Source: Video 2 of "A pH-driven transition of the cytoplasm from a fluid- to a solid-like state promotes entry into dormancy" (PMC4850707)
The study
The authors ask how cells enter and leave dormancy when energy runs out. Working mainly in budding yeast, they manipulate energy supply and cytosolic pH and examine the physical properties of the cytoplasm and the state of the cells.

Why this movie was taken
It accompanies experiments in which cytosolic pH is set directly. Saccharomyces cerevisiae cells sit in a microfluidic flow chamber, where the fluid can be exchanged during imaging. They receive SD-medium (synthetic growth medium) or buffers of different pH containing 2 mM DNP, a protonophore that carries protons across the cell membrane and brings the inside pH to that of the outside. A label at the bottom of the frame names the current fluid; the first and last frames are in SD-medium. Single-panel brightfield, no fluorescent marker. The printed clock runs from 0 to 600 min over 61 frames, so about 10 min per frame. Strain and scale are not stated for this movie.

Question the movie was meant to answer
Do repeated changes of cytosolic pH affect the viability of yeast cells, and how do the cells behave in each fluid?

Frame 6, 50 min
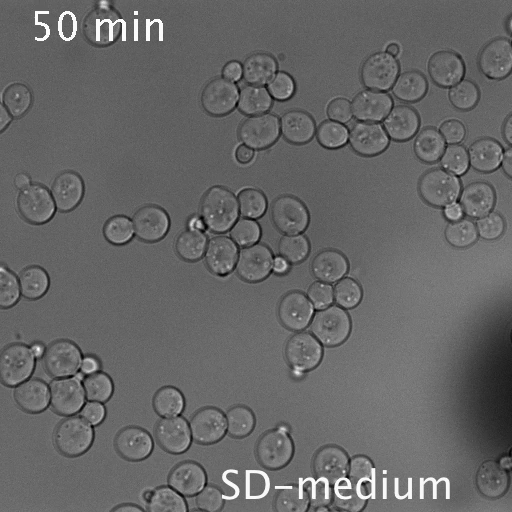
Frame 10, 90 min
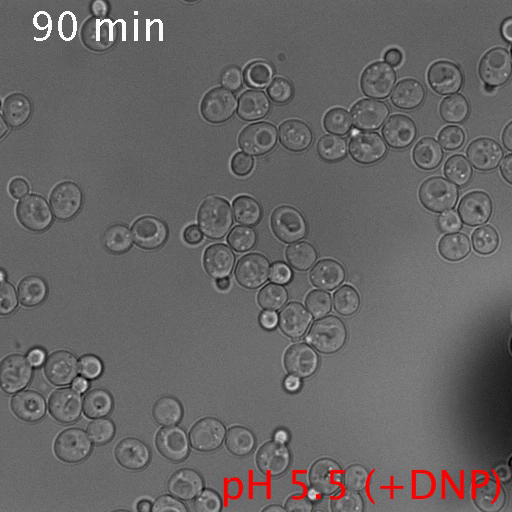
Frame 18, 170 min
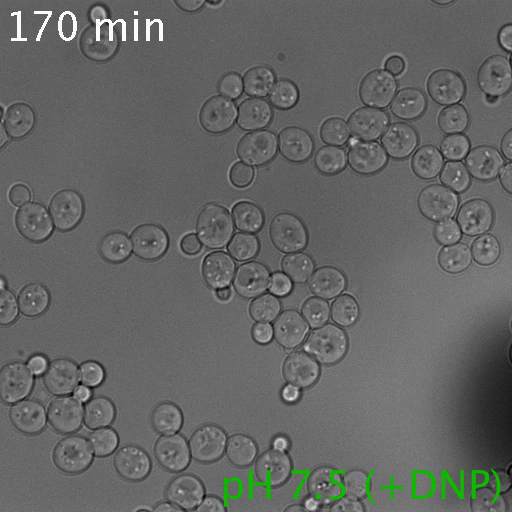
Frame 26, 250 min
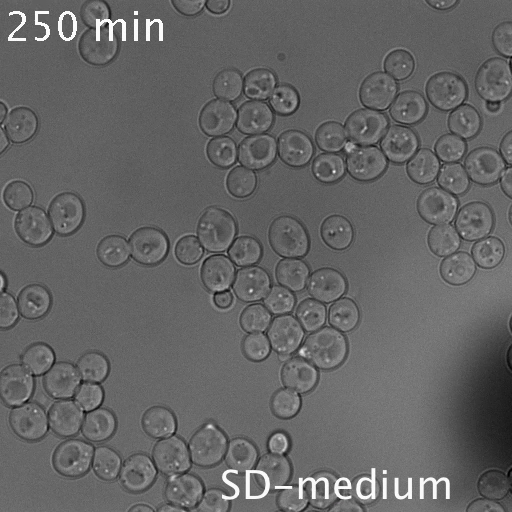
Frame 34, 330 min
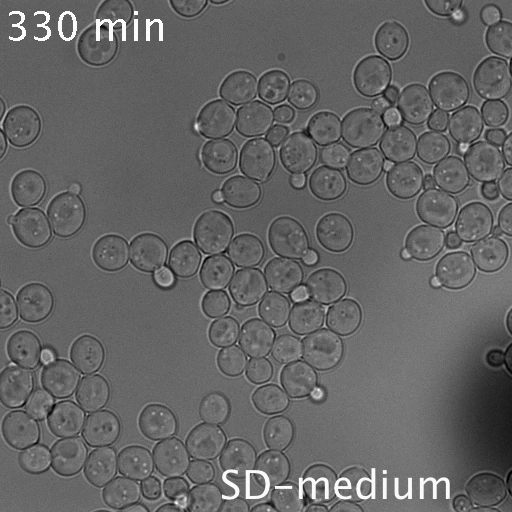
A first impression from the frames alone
Barely emerged bud sites stay frozen through both DNP buffers for about 200 min and then grow out at the same place. Frames: a bright speck at a junction in the upper-right colony is present by 60 min, stays almost unchanged through pH 5.5 and pH 7.5, is still small at 250 min, enlarges at about 270 min and is a faceted bud by 290 min. The junction speck in the lower group behaves alike, so two colonies give the same result. Larger stalled buds restart earlier, at about 210 min. Known: bud sites depend on Cdc42 polarity, septins and actin, and loss of energy usually disperses actin-based polarity. Inference: something at the site, such as the septin ring, landmark proteins or already softened wall, may survive acidification and energy loss as a positional memory, while the secretory machinery has to be rebuilt.

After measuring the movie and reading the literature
Stalled tiny yeast buds later regrow in place
In one field of yeast, all three buds that had only just appeared when a proton-carrying drug arrived stayed tiny for about three hours, including about an hour or more after the drug was removed, and then grew out at exactly the same spot.

The molecular explanation cannot be tested here: there is no polarity, septin or actin marker, no z-stack, no control without DNP and no second usable movie. What follows rests on three tiny buds in one field.

The first reader saw specks between cells that stayed small through two DNP buffers and later became buds. This is correct in 3 of 3 sites. At 60 min, the first DNP frame, two junction specks are visible, and I found a third beside the second: a 4-6 px nub whose outline runs into its mother. That nub is plainly a bud and not debris. All three change little through pH 5.5 and pH 7.5, remain tiny after medium returns at 180 min, enlarge at about 240-260 min, and are obvious buds by 280-290. T1 creeps up slightly from about 210. Before DNP, one speck became a 13 px bud in about 20 min, so 60-80 min in medium is a long wait, though that reference is a single bud.

Among nine larger buds, eight had grown by 3 px at 210-240 min and one at 260, against 270 for the two tiny buds measured. This does not establish a size rule. With a relative (+20%) criterion the tiny buds overlap three larger ones (rho=-0.51, p=0.11), the correlation is not significant without the tiny buds (rho=-0.50, p=0.17), and one roughly 10 px bud restarted early.

A molecular memory of position is not needed. A nub with a neck already marks the site. Of ten fresh buds on other cells, three were visible by 260 min and seven at 270-300. The tiny sites therefore resume with the earliest fresh buds and ahead of most; whether the existing nub gives a head start is undecided. I infer, without a test, that tip-directed growth is slow to return. pH alone does not explain the delay, since cytosolic pH recovers in about 10-20 min in Fig. 3A and Gcn3 assemblies mostly go within 20-30 min in Video 8. 'Energy loss' is not established: the paper's DNP buffers are generally said to contain 2% glucose, and several medium buds grew slightly at pH 7.5.

The paper uses this movie only for viability. The nearest work I opened, PMC6838200, shows a polarity protein condensing in similar buffers and, after energy depletion, reversing within 10 min of glucose, but tracks no stalled buds. In-place resumption is ordinary yeast biology in a new setting. Tagged septin, Spa2 and Cdc42 in the same fluid sequence, with many more tiny buds, would settle the cause.

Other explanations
1. Molecular positional memory (septin ring, landmark, Cdc42 patch). For: same-site regrowth in 3 of 3. Against: a visible bud and neck already mark the site. No marker, so untested; about 0.25 as the operative cause.
2. Debris or gaps. For: specks lie at junctions. Against: 3 of 3 become buds and T3 has a continuous outline. 0.02.
3. Detection effect for the delay. For: T1 creeps up from about 210 min; under +20% the tiny buds overlap three larger ones. Against: T2 and T3 show no growth until 240-250 min; equal volume gain would enlarge a small bud's diameter sooner. Partial contribution about 0.3.
4. Cell-cycle position: tiny buds are early in the cycle and need new synthesis to continue. Untested; about 0.3, compatible with the main explanation.
5. Crowding: all three tiny buds lie between neighbours. Against: free-standing S2 restarts late too (250-260 min); for: no free-standing tiny bud exists as control. 0.15.

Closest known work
Nearest: PMC6838200 (opened). DNP phosphate buffer at pH 5.5 and energy depletion put the polarisome protein Aip5 into condensates; under energy depletion it leaves bud tip and neck, reverses within 10 min of glucose and repolarises to the tip. Same: reversible loss of tip machinery in budded cells, similar buffers. Differs: no tracking of just-emerged buds, no bud growth lag. Left as new: three tiny buds holding their place and waiting 60-80 min in medium.
PMC11130202 (opened): Spa2 leaves the bud tip within 5 min of glucose starvation and is back by 30 min. No DNP, no regrowth measurement.
PMC5349148 (opened): glucose-starved live cells keep actin cables unless the uncoupler FCCP is added. No regrowth.
PMC7358136 (opened): eIF2B filaments in DNP pH 5.5; those formed by energy depletion dissolve within 10 min of nutrient return; bulk growth lag only.
PMC8594939 (opened by keyword): quiescence entry; passages returned do not address stalled buds.
Ten searches found no report; closed older literature was not checked.

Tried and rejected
Breakpoint regression of restart time was unstable and discarded (rho=-0.23, p=0.50). Circle fitting failed for T3. A smooth size gradient is not accepted: not significant under +20%, nor without the tiny buds, and one roughly 10 px bud restarted early. My earlier statement that nubs gain no head start over fresh buds is withdrawn: they preceded 7 of 10. Debris reading rejected. Bud diameters depend on focus (dark buds measured at the outer ring, bright ones inside). Other movies could not serve as replicates.

